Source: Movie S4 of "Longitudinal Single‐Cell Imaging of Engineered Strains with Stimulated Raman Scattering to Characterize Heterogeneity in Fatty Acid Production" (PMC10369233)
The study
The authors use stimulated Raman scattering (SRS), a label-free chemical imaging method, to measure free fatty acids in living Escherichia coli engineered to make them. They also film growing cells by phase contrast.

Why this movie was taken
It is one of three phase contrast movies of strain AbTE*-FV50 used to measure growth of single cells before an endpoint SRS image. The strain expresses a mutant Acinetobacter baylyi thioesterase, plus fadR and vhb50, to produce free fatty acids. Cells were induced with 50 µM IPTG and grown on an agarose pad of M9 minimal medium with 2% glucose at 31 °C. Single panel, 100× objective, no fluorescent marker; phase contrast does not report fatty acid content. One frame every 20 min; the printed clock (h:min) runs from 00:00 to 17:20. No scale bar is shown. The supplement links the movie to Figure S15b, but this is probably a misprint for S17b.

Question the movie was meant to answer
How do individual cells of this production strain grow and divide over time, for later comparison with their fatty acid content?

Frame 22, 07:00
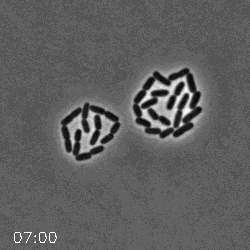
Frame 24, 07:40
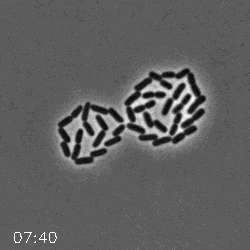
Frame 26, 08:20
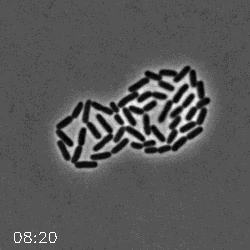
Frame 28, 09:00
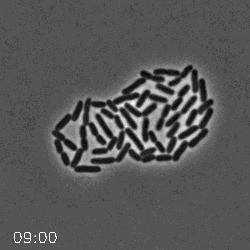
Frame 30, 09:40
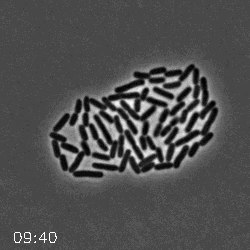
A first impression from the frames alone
The two long undivided upper-edge rods appear to be sisters, sharing a division block from birth. Traced backward, the neighbouring rods called delayed at 09:40-11:20 stay adjacent through 09:00, 08:20, 07:40 and 07:00. They seem to arise from one long peripheral rod that splits between 06:20 and 06:40. I see neither divide afterwards: both are followed to about 13:00, and the longest to 17:20. Many relatives meanwhile divide every 80-140 min. A block shared by sisters suggests something inherited from the mother, such as a plasmid or thioesterase dose, DNA damage with SOS induction, or a chromosome segregation problem. Independent random septation delays would rarely pair in this way. The cause is inference, because phase contrast shows neither chromosomes nor enzyme. A shared edge position is an alternative, but neighbouring upper-edge rods divide at 10:40.

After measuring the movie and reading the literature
Two sister bacteria stop dividing together
Two E. coli cells born from one mother both grew for at least seven hours without visibly splitting while most relatives divided in about two hours, but this is one striking pair among 27 and its cause is unknown.

The two rods are sisters: one rod at 06:20 is two at 06:40, and these become the long neighbours at the upper edge. The upper one never divides before 17:20. The lower one looks undivided to about 13:40; after that it cannot be followed. This second point is softer. Software split the lower rod at 09:20, and its waist then overlaps that of control cells beginning to divide; what differs is that the waist does not deepen, whereas in 17 of 19 controls it was deep one frame after the split.

Does this show inheritance? The test closest to the claim came out against it. Of 27 sister pairs, 3 were jointly undivided at 10:40 against 2.0 expected by chance (p=0.29), and 8 were split between a dividing and a non-dividing sister. Long cells were common: 14 of 54. A broader test favours sister similarity: intervals differed by 2.56 frames in sisters, 3.51 when shuffled (p=0.036) and 3.83 in nearest non-sisters born in the same frame (paired p=0.029). The effect is strong for the 13 pairs born at 06:40-07:00 (p=0.003) and absent in the 10 pairs born at 07:20-07:40 (p=0.91). It fades if this pair is dropped (p=0.10) or the software split is accepted (p=0.08-0.12). Position alone is an unlikely cause, but chance is a live rival.

The colony, like the two other production colonies, later elongates with few divisions; the published length plots show this from about 8-10 h. These sisters may simply have entered that state early. No wild-type movie resolves single divisions, so a link to fatty acid production is untested, as are DNA damage, segregation and enzyme dose.

The supplement adds one useful fact. In Figure S17b the upper rod is bright in fatty acid and the rod beside it dark; the second early-blocked pair looks the same. That is 2 of 2 pairs, matched by eye at one time point. It speaks against a shared fatty acid load as the cause, but not against shared enzyme dose. Figure S17d plots two outlying long cells, one high and one low producer, possibly these sisters.

In what I read the paper does not note kinship. Sister memory of E. coli cycle time is known (PMC7932692). What remains new is small: one clear pair, perhaps two, in a producing strain.

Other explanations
1. Chance pairing among common long cells, about 25%. For: 14 of 54 cells, and 6 of 26 born at frames 21-22, were undivided at frame 33; the pair was chosen after being seen; joint-block p=0.29 overall, 0.059 for births 21-22. Against: timing similarity in that cohort.
2. Specific inherited defect (DNA damage/SOS, chromosome segregation, division-protein shortage), about 15%. For: both affected from birth while still growing. Against: no reporter; 8 of 27 pairs discordant, including 161/166, where one sister took at least 13 frames and the other 6.
3. Edge position, about 5%. For: pairs 50/53 and 195/198 are peripheral. Against: edge cells 15, 7 and 25 divided at frames 28-29; inner cell 161 was delayed; same-birth neighbours are less alike (p=0.029), though they lay slightly farther apart (15.8 px against 13.4 px).
4. Missed septum in the lower rod, about 5%: not excluded by the profile, certainly not after 13:40.
5. Shared high fatty acid load: disfavoured. At the endpoint the upper rod is bright and the rod beside it dark; pair 195/198 looks the same. That is 2 of 2 pairs compared, matched by eye, endpoint only, with the lower rod's late identity uncertain; enzyme dose is untested, and the authors warn that fatty acid may come from other cells.

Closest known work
PMC7932692 (opened, passages): sister E. coli held side by side keep similar properties, with non-genetic memory including cell-cycle time. Same: sister similarity in division timing in a shared place. What is left as new: one clear pair, perhaps two, in a fatty acid-producing strain where the shared delay lasts hours. PMC6959608 (not opened, search abstract only): DNA break repair delays completion of division; no sister test in the text seen. PMC3549993 (not opened, abstract only): fatty acid production harms membranes and viability; no single-cell division in the text seen. Source PMC10369233 (opened): plots lengths, not kinship.

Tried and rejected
Simple thresholding merged cells; a Hessian call failed; septum-based splitting worked to about frame 32, with more lost or false labels after. Automatic split of the lower rod overruled by eye; cell 65, lost at frame 29, counted as undivided by eye. Sensitivity: without the first correction the sister timing test weakens to p=0.08-0.12; treating 65 as divided gives p=0.019. S2 and S3 segmentation abandoned. SRS intensity not measured numerically. My first draft misdescribed the control frames in a check and said 5 rather than 6 of 26 undivided cells; both are corrected here.

